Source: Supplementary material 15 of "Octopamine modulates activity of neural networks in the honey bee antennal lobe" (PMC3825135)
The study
The authors image calcium in olfactory projection neurons of living, restrained pollen-forager honey bees (Apis mellifera carnica), and compare background activity and odor responses before, during and after bathing the brain with octopamine (1 mM, 10 mM, then saline wash).

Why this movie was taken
It appears to belong to the odor-response set, which covers the four conditions. Which odor (1-nonanol, 1-hexanol or 2-heptanone) and which condition this file shows is not certain. Projection neurons of the right antennal lobe were backfilled with the calcium dye Fura2-dextran. The single panel appears to be a processed map on black: each patch is one identified glomerulus, filled with one false colour for its calcium signal (340/380 nm ratio). In the paper's colour code, dark blue is low and red is high. Odor responses were recorded at 5 Hz, with 30 frames before a 2 s odor pulse; if frames are unchanged, 110 frames are about 22 s. No clock or scale bar is visible.

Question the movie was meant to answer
How does the calcium signal in each glomerulus behave before, during and after the odor pulse under this condition?

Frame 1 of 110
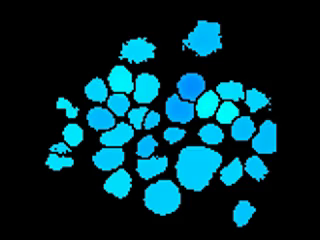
The honey bee antennal lobe sorts odor information by glomerulus: each patch here is one neuropil knot where receptor neuron axons of matching type converge on the dendrites of a few projection neurons, with local interneurons, many of them inhibitory, linking the knots. Because Fura2-dextran was backfilled into projection neurons, the ratio reports calcium in the lobe's output cells, after this local processing. In other work, that calcium rises as spiking and synaptic input increase, and an odor drives its own subset of glomeruli while others stay flat or are inhibited. Octopamine, released by modulatory neurons in arousal and reward, could shift receptor input, inhibition or projection neuron excitability; one octopamine receptor, AmOA1, sits mainly on inhibitory neurons in this lobe [PMC3807565]. The experiment asks whether octopamine changes these patterns.

At the start, about six seconds before the expected odor if the timing is unaltered, the lobe appears to be at background. Nearly all of the roughly thirty glomeruli share a similar signal and none stands out as strongly activated. Two adjoining glomeruli sit lowest, while a few, including two right beside them, sit slightly higher. Each glomerulus appears to be shown relative to its own pre-odor average, so these are momentary departures, from spontaneous activity or noise, and not lasting differences in resting calcium or dye loading. One frame cannot separate activity from noise, nor reveal the octopamine condition.

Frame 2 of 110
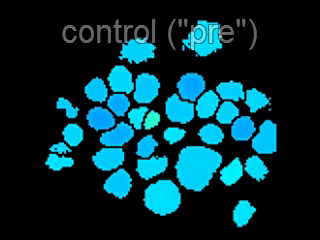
The lobe is being recorded before octopamine: the label now reads control ("pre"), which settles the condition left open earlier. With the odor still several seconds away if the timing is unaltered, the glomeruli are fluctuating individually. One small central glomerulus goes from below average to the highest signal in the lobe within one frame, about 0.2 s, while its immediate neighbour rises only slightly. A few glomeruli to one side of it dip, and most others barely shift.

In other work, projection neurons fire spontaneously and their glomeruli show brief calcium transients without odor, probably driven by ongoing receptor neuron input and shaped by local inhibition. The jump could be the start of such a transient, but noise is possible, since a small glomerulus averages few pixels.

Of the two lowest glomeruli, one has already returned to the common level and their two higher neighbours have fallen back, so uneven dye loading cannot explain most of those starting differences.

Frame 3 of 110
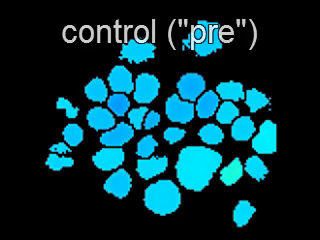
The antennal lobe stays at background, and the small central glomerulus has not begun a sustained transient: its signal falls from the lobe's highest to below average in one frame (about 0.2 s at the recording rate), while its immediate neighbour slips only a little. In projection neurons, calcium usually clears over several hundred milliseconds or more as pumps and buffers, including the dye, take it up, so this full reversal makes noise in a small glomerulus the likelier reading of the earlier jump.

Across the lobe, a glomerulus already slightly raised in the last frame climbs further and is now the highest, and the very large glomerulus beside it brightens slightly. The large one averages many pixels, so shared spontaneous input is possible, but so is frame-to-frame variation. Meanwhile two round glomeruli stay low in both frames, which could reflect slower activity; a fixed offset is unlikely if each is shown relative to its own average.

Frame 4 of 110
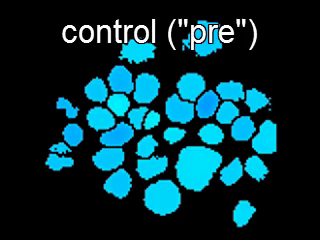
The antennal lobe is still at pre-odor background, with individual glomeruli drifting in opposite directions and no pattern spreading across the lobe. Both round glomeruli that had stayed low now rise, one to the common level and the other to among the highest. The second is close in size to neighbours that barely change, so pixel number alone does not account for its jump. Its projection neurons may have fired a spontaneous burst, in which case its calcium should decay over the next few frames, although weak dye loading could also make it noisy.

The small central glomerulus swings up again, which supports noise there. The glomerulus beside the very large one drops back in one frame while the large one stays steady, which weakens the idea of shared input. One oval glomerulus remains low beside its recovering neighbour, possibly through lower spontaneous drive or local inhibition.

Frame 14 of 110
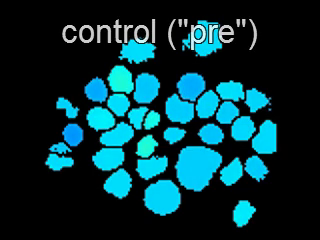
The lobe's output is still spontaneous, with the odor about three seconds away if the timing is unaltered, but some changes now last long enough to look like real calcium signals. One round glomerulus near the lobe's edge rises, dips back for a single frame, jumps to the highest level, and then returns to the common level over most of a second. That decline fits calcium clearance after a spontaneous burst in its projection neurons, but the dip on the way up shows how much noise is mixed in.

On the opposite side, several adjoining glomeruli stay low together for over a second, then most recover. Shared inhibition from local interneurons or a lull in receptor input could do this, though slight brain movement or light scattered between neighbours could also link them. One of them then becomes one of the highest within a single frame, perhaps a new burst.

The round glomerulus I suspected of bursting fell below the common level within 0.4 s, so the slow decay I predicted is missing and noise is likelier. The very large glomerulus barely shifts.

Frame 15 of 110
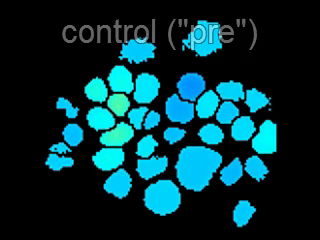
Projection-neuron output rises together in a group of neighbouring glomeruli while the odor is still about three seconds away, if the timing is unaltered. Within one frame, a glomerulus in the middle of this group goes from the common level to the highest in the lobe, an elongated one close by climbs nearly as far, and a low one at the group's outer edge becomes one of the highest. Another already high last frame eases but stays raised.

Because each glomerulus receives its own receptor type, a joint rise probably reflects local interneurons briefly releasing several from inhibition, or weak background odor driving them together. Slight brain movement or scattered light could also link neighbours, but the small central glomerulus beside them falls, so a lobe-wide brightness shift is unlikely. If these are bursts, the signals should outlast the next few frames.

Across the lobe, one round glomerulus and its neighbour sink lower together; lateral inhibition is possible, but one step cannot show it.

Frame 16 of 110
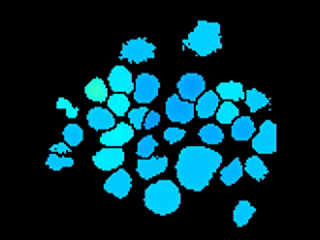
The projection neurons are still spontaneously active before the odor, but the joint rise in neighbouring glomeruli is already breaking up. The glomerulus that had peaked in the middle of the group and the elongated one each lose much of their gain within one frame (about 0.2 s) yet stay above the common level. The one at the outer edge climbs further to become the lobe's highest, making it the better candidate for a burst. Two adjoining glomeruli instead drop, one to the common level and one well below it.

This split weakens a single shared cause such as group-wide disinhibition, brain movement or scattered light. Separate receptor inputs are likelier, with noise adding to the fastest swings.

Across the lobe, the low round glomerulus and its neighbour stay low for a second frame, as brief inhibition would allow, though a lull in receptor input would look the same. Nearby glomeruli diverge, two rising while several fall, and the very large one holds steady, so no lobe-wide change is under way.

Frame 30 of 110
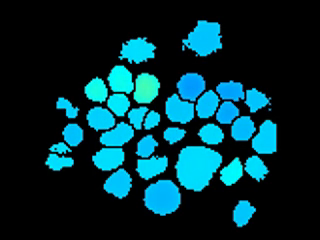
The lobe stays in spontaneous activity right up to the expected odor onset, which follows now if the timing is unaltered, and no lobe-wide pattern has appeared. Regional coordination is clearer, though. Early in the interval the group that had risen together before rises again, more strongly: four of its glomeruli climb within about 0.4 s, with slightly staggered peaks, and the one in the middle reaches the highest signal so far before the group falls back within another 0.4 s. A brief shared release from inhibition, or overlapping receptor input, could produce such a joint transient.

Across the lobe, the round glomerulus and its neighbour that had sunk together then rise together and stay raised for about a second before easing. The round one ends low again while its neighbour stays at the common level. Shared local inhibition that waxes and wanes could link them, but so could light scattered between touching glomeruli.

The outer-edge glomerulus was back at the common level within 0.4 s, so my burst reading was probably wrong. Over the last second, however, it and several of its neighbours are raised while some glomeruli across the lobe stay low. Neighbours thus tend to move together and distant glomeruli do not, which argues against a uniform lobe-wide change, though not against slight brain movement.

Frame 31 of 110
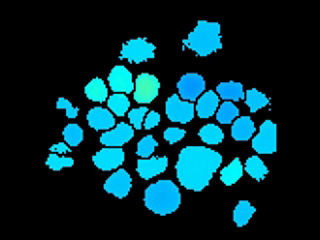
The lobe shows no odor response yet, and its projection-neuron pattern is unchanged: the raised cluster of neighbouring glomeruli stays high, the low ones across the lobe stay low, and the very large glomerulus holds steady.

This stillness says nothing about the biology. In earlier steps several glomeruli, especially the small ones, swung noticeably from frame to frame, yet here even they hold the same values. Spontaneous firing and recording noise would not pause together in every glomerulus, so this is a repeated movie frame and not 0.2 s of real quiet. No recording time has passed, so the thirty different frames seen so far are the full pre-odor baseline, and the missing response is not evidence of delay or insensitivity.

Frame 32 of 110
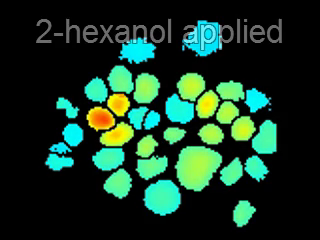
The odor has now reached the antenna, and the lobe switches from spontaneous fluctuation to a combinatorial odor response. The label reads 2-hexanol, although the study lists 1-hexanol, so the exact alcohol is uncertain. Within one frame, nominally 0.2 s, three adjoining glomeruli jump to the strongest signals, far beyond the earlier flicker. Across the lobe, an oval glomerulus rises almost as far as the third of them, its formerly low neighbours reach intermediate to high levels, and the very large, previously steady glomerulus rises strongly too.

Receptor neurons tuned to the alcohol are probably firing together and driving their projection neurons through fast cholinergic synapses. The signal just before the odor did not predict the response: the strongest responder had been unremarkable, while the formerly highest glomerulus gains only modestly.

A pair beside the strongest trio, including the small central glomerulus that flickered earlier, barely rises, so scattered light cannot explain the main pattern, though it or slight movement could add to the weak, nearly lobe-wide increase. Broad receptor tuning would do so too. Weak responders may lack input or be held down by interneurons; no glomerulus clearly drops, so inhibition is not demonstrated.

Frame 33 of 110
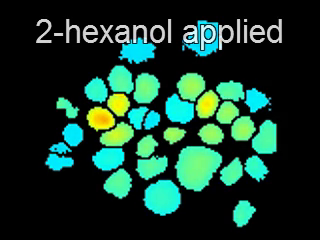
The odor response is already easing from its first peak, probably while the odor is still present if the 2 s pulse is unaltered. The leading trio of glomeruli loses signal within one frame (nominally 0.2 s): its strongest member still leads the lobe, while the one at the trio's lower end falls toward the intermediate group. The very large glomerulus and many moderate responders ease too.

In other work, projection neurons often answer odor with a strong onset burst and a weaker sustained phase, as receptor neurons adapt and odor-driven GABAergic interneurons restrain the output. Either could be starting here, but one step cannot separate them from movement or noise added to the onset peak.

The decline is not uniform. An oval glomerulus across the lobe holds nearly steady among falling neighbours and now rivals the trio's second member, so a simple lobe-wide dimming cannot explain everything. A small mid-lobe glomerulus, between the weak pair and the oval's group, rises a little further; it was quiet before the odor, so a slower response is possible. The flickering small central glomerulus, by contrast, stays at background.

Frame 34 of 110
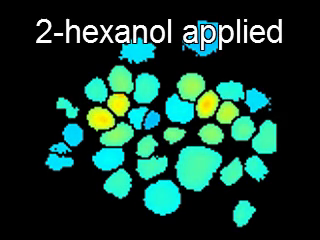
The odor response is narrowing onto fewer glomeruli: a second frame of decline takes signal from most moderate and weak responders, while a few strong ones hold. The trio's leader loses more of its onset peak and its lower member drops to an intermediate level, yet the middle member barely changes. Across the lobe, the oval glomerulus edges up and now matches or slightly exceeds the former leader, and one neighbour rises with it while two others fall. These small gains are within earlier flicker, but the oval's persistence now spans two steps.

Such divergence fits glomerulus-specific adaptation of receptor input, or interneurons suppressing weakly driven projection neurons more than strongly driven ones, which would sharpen the odor code. The very large, less noisy glomerulus also eases again, so the decline is probably more than noise. The small central member of the weakly responding pair becomes one of the lobe's lowest, making it a candidate for inhibition, though a sustained drop below its pre-odor level would be needed. The small mid-lobe glomerulus slips back to its onset level, so a slower response there stays unproven.

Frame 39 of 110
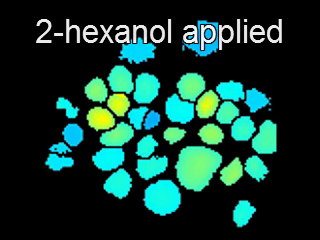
The lobe has moved from its onset burst into a lower, still odor-specific plateau, about a second later at the nominal rate. The trio's leader and middle member and the oval glomerulus across the lobe lose their highest signal but remain the strongest three. Their decline is uneven: the oval drops sharply in one frame, then partly recovers, so its earlier persistence was brief. Receptor adaptation plus interneuron inhibition probably sets this balance, with noise in the fast swings.

The very large glomerulus reverses its easing and climbs over two or three frames, then holds. Because it averages many pixels, this is likely a real slower increase, perhaps from building receptor input or relief from inhibition. A small neighbour beside it also rises, as does the outer-edge one near the trio, and the mid-lobe glomerulus holds its level, while others, including one between the trio and the very large glomerulus, keep falling. The response is therefore redistributing, not simply narrowing as I suggested.

The weak pair's small central member stays at or near the lobe's lowest and sits below its own pre-odor average, consistent with sustained inhibition or a loss of its resting input. The odor label is just starting to fade, so the pulse may be ending.

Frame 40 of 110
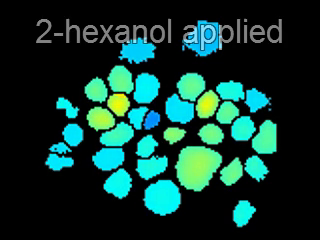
The odor response persists as the label fades, with no lobe-wide collapse in projection neuron calcium. Receptor neurons may still be signaling, and calcium clearance would lag behind any fall in firing, so this frame cannot mark when odor left the antenna.

The strong responders are separating. Two adjoining members of the trio, including the lower one, lose signal while the third holds, and the oval glomerulus across the lobe also stays near the top. Uneven receptor adaptation or local inhibition could do this, although one step is within earlier flicker. The very large glomerulus edges up again, adding modest support for a slower response. Its small neighbour dips but remains far above its pre-odor level, a step within its usual flicker, so it may still share that slower increase.

The weak pair's lower member sinks further, while its partner stays almost steady. This strengthens the case for active, glomerulus-specific inhibition, but a small glomerulus is noisy and the drop must last.

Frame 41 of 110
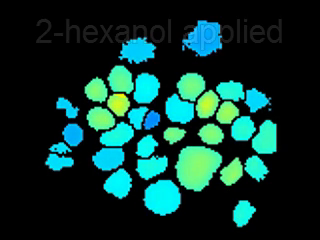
The projection neurons still carry the odor pattern as the label all but disappears, about ten frames after it appeared. That matches a 2 s pulse at 5 Hz, so receptor drive is probably just ending. The two strongest glomeruli, one in the trio and the oval across the lobe, both ease but still lead. Withdrawal of odor could begin this way, but adaptation would look the same, and calcium clearance would blur the offset.

There is no common fall: a neighbour touching the oval rises as the oval declines, which argues against uniform dimming or scattered light as the sole cause. Delayed input or relief from inhibition could raise it, though the step is within earlier flicker. The very large glomerulus eases slightly, so its slower increase may have levelled off.

The weak pair's lower member stays lowest without sinking further, leaving sustained inhibition possible. A round glomerulus at the trio-side edge drops sharply, a new candidate for inhibition only if the drop lasts.

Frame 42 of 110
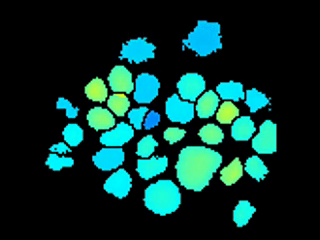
With the label gone, the lobe is probably entering the odor-off phase, and its two strongest outputs fall first: the oval glomerulus and the trio's middle member, which had taken over the lead, both drop to the level of moderate responders, each for a second step. Receptor drive probably fades as odor clears the antenna, letting projection neuron firing slow and calcium be pumped out, but adaptation could still produce this.

The shutdown is not uniform. A round neighbour of the oval falls with it, while another neighbour edges up and joins the leaders, as does the outer-edge glomerulus near the trio. The gains are small, so offset excitation or release from inhibition remains a guess. The very large glomerulus eases again only slightly, so its slower response largely outlasts the label.

The weak pair's lower member stays lowest, keeping inhibition possible. The round glomerulus at the trio-side edge returns to the common level in one frame, so its sharp drop was not sustained inhibition and was probably noise.

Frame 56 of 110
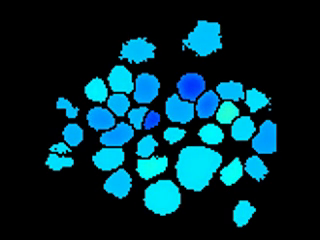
The lobe switches off its odor response, and some projection neurons then fall into a slower after-suppression. Over roughly the first second, the trio, the oval glomerulus and the very large glomerulus lose most of their odor-driven calcium, as expected when receptor drive fades, firing slows and pumps clear calcium. The very large glomerulus declines smoothly, so its response outlasts the label only briefly.

Suppression is selective. The round glomerulus that was highest just before the odor undershoots its pre-odor level first, within about half a second of label-off, and partly recovers. The oval's round neighbour sinks step by step for over two seconds to match the lobe's lowest, and the oval and, more modestly, the trio's leader also end below their pre-odor averages. Excited glomeruli turning inhibited after odor offset is a known bee response type [PMC11377060]; GABAergic inhibition, calcium-activated potassium currents or silence in receptor neurons could produce it. Another neighbour of the oval drops early, then climbs to among the lobe's highest, arguing against movement or dimming shared by the whole region; it may be a renewed spontaneous burst.

The weak pair's lower member sinks to well below anything it showed before the odor. Lack of odor excitation alone cannot do that, so inhibition, or a loss of its resting input, is likelier.

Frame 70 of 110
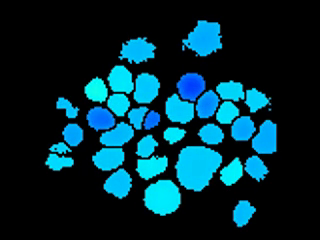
The projection neurons' after-suppression deepens and persists, nominally out to between five and six seconds after the odor label vanished. The oval's round neighbour sinks for another second or so to the lobe's lowest level, then lifts only slightly by the end, leaving most of its deficit. The oval follows it down, swinging in between, while a third glomerulus touching the round one dips less and ends back near its pre-odor level. The trio's leader also dips below its pre-odor range several times, with sharp returns. In moth projection neurons, suppression after an odor pulse lasts about a second [PMC4781831], so these lows are long; slow inhibition, reduced receptor firing or baseline drift could hold them.

The weak pair's lower member regains a little signal while its partner stays steady, as waning suppression would allow.

The raised neighbour of the oval eases back over most of a second and then fluctuates. Its gradual rise and fall fit a brief spontaneous burst followed by calcium clearance.

The very large glomerulus drifts only slightly lower, and elsewhere glomeruli rise and fall independently: spontaneous activity, mixed with noise, now dominates most of the lobe.

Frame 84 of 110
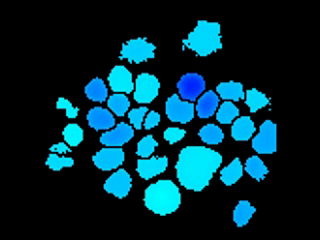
The suppression of the oval glomerulus and its round neighbour persists, while the weak pair's lower member escapes from its own low state, so the two lows probably have different causes. The round neighbour stays low throughout, drifting slightly down and back, and the oval stays between it and the rest of the lobe. The third adjoining glomerulus touches the round one yet fluctuates close to its pre-odor level, so the lasting suppression is largely confined to two glomeruli. The small fluctuations of these neighbours do tend to match, which shared inhibition, scattered light or local movement could explain. At more than eight seconds after the odor label vanished, lasting receptor silence or baseline drift is also plausible.

The weak pair's lower member climbs over about two seconds, passes its nearly unchanged partner, then settles level with it. That gradual return fits release from inhibition, or returning receptor input.

The very large glomerulus turns slightly upward late in the interval, probably renewed spontaneous drive. Most other glomeruli keep fluctuating independently, with no sign of a second odor response.

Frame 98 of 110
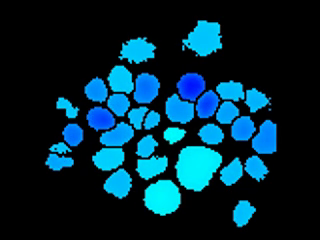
Nearly eleven seconds after the odor label vanished, the control lobe shows no return of the odor pattern, but single glomeruli still depart from background on their own. The clearest event is in a large round glomerulus beside the very large one: its signal jumps to the lobe's highest within one frame and falls most of the way back in the next. It was among the steadiest glomeruli before the odor and averages many pixels, so ordinary noise is unlikely; a brief spontaneous burst is possible, though most of the signal is gone sooner than calcium usually clears. Its very large neighbour hardly moves, which argues against movement or scattered light.

At the lobe's edge, on the side away from the suppressed oval, one round glomerulus falls over about a second from among the highest signals and then stays low, so a lull in receptor input or local inhibition is plausible. The trio's leader beside it dips only in the last second, to its lowest signal, and the outer-edge glomerulus drops within about 0.4 s. Both have shown similar brief dips since the odor, so these need not be new states. The staggered timing argues against one common trigger.

The oval's round neighbour stays lowest and the oval remains just above it, with small swings, so their suppression has not lifted.

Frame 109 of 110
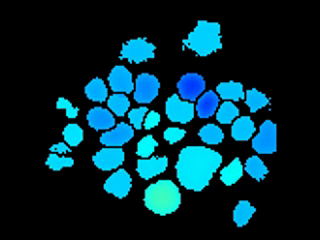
In the last two seconds or so of the control recording, projection-neuron output is spontaneous again and the odor pattern does not return. The large round glomerulus beside the very large one again jumps to the lobe's highest signal in one frame, falls back within about 0.4 s, then wavers slightly above the common level until a second jump in the last frame. It repeats its earlier brief event, and its pre-odor signal was very steady, so intermittent spontaneous bursts are likelier than noise. Its very large neighbour stays almost steady, arguing against shared movement or scattered light.

The round glomerulus at the far edge dips once more before returning to the higher levels and staying there, which fits a passing lull in receptor input or transient inhibition better than baseline drift. The trio's leader rises from its dip at once but then wavers. About half a second before the end, it and the adjoining glomeruli of its group sink together for two or three frames while the edge glomerulus and some across the lobe are raised, so neighbours still share slow fluctuations as they did before the odor.

The oval's round neighbour lifts partly, yet it and the oval remain lowest. Suppression more than twelve seconds after the label vanished could be slow inhibition, receptor silence or drift; this recording cannot separate them.

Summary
The honey bee antennal lobe turns receptor input into a pattern across glomeruli. Receptor neurons excite projection neurons, and in other work local interneurons reshape their output. Fura2-dextran reports calcium in those projection neurons, here before octopamine, with each glomerulus apparently shown relative to its own pre-odor average. Times assume 5 Hz and count the repeated frame 31 once. From 0 to about 6 s, glomeruli fluctuated around the same level, some singly and some with neighbours, probably through spontaneous input mixed with noise. At about 6 s, 2-hexanol (as labelled; the study lists 1-hexanol) evoked a response within one frame. A trio of adjoining glomeruli rose most, an oval glomerulus across the lobe nearly matched them, and many others rose moderately. Within about a second the peak eased to a lower, changing plateau, probably through receptor adaptation and inhibition, while the very large glomerulus built up again more slowly. After the label vanished at about 8 s, most odor-driven calcium declined over roughly a second, as firing presumably slowed and calcium was cleared. Spontaneous fluctuation returned, but the oval and its round neighbour were still lowest at about 21.4 s.

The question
The movie answers clearly for the main odor response and partly for the rest. Before odor (frames 1–30), glomeruli flickered without a lasting lobe-wide pattern; because each is scaled to its own average, resting levels cannot be compared between glomeruli. During odor (frames 32–41), most rose by different amounts and with different time courses: strong onset then easing in the trio, a slower second rise in the very large glomerulus, and little or no rise in a central pair. Afterward (frames 42–56), responses subsided unevenly, and some glomeruli fell to long low states (frames 56–109). One trial cannot fully separate inhibition from drift, or show what octopamine changes.

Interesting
First, two strong responders turn into the lobe's lowest glomeruli. The oval and its round neighbour rise well above their pre-odor averages during odor, then stay far below them from about frame 60 to the end; the trio's leader ends lower more modestly. In the control movies for 1-nonanol and 2-heptanone, the same two fall below baseline while the odor is on and partly recover, so they seem prone to inhibition. Post-odor inhibition is a known response type in bees [PMC11377060], but more than ten seconds is long. Slow inhibition, potassium current, receptor silence or drift remain possible. Confidence is moderate; test with repeated trials, no-odor controls and GABA-B blockers.

Second, the weak pair's lower member sinks below its whole pre-odor range after frame 42 and climbs back to about its pre-odor level near frame 78. In the 2-heptanone control it also goes low after the odor. This suggests inhibition followed by release. Confidence is moderate because it is small and noisy; test with intracellular recording and picrotoxin.

Third, the trio tended to rise and fall together before the odor (frames 15 and 19–20), then responded together. They might share an interneuron or trace-odor input. However, the link is weaker in the other two control movies and fades after this odor, so it may be chance. Confidence is low; test by correlating long background recordings with odor responses, with antennae intact and silenced.

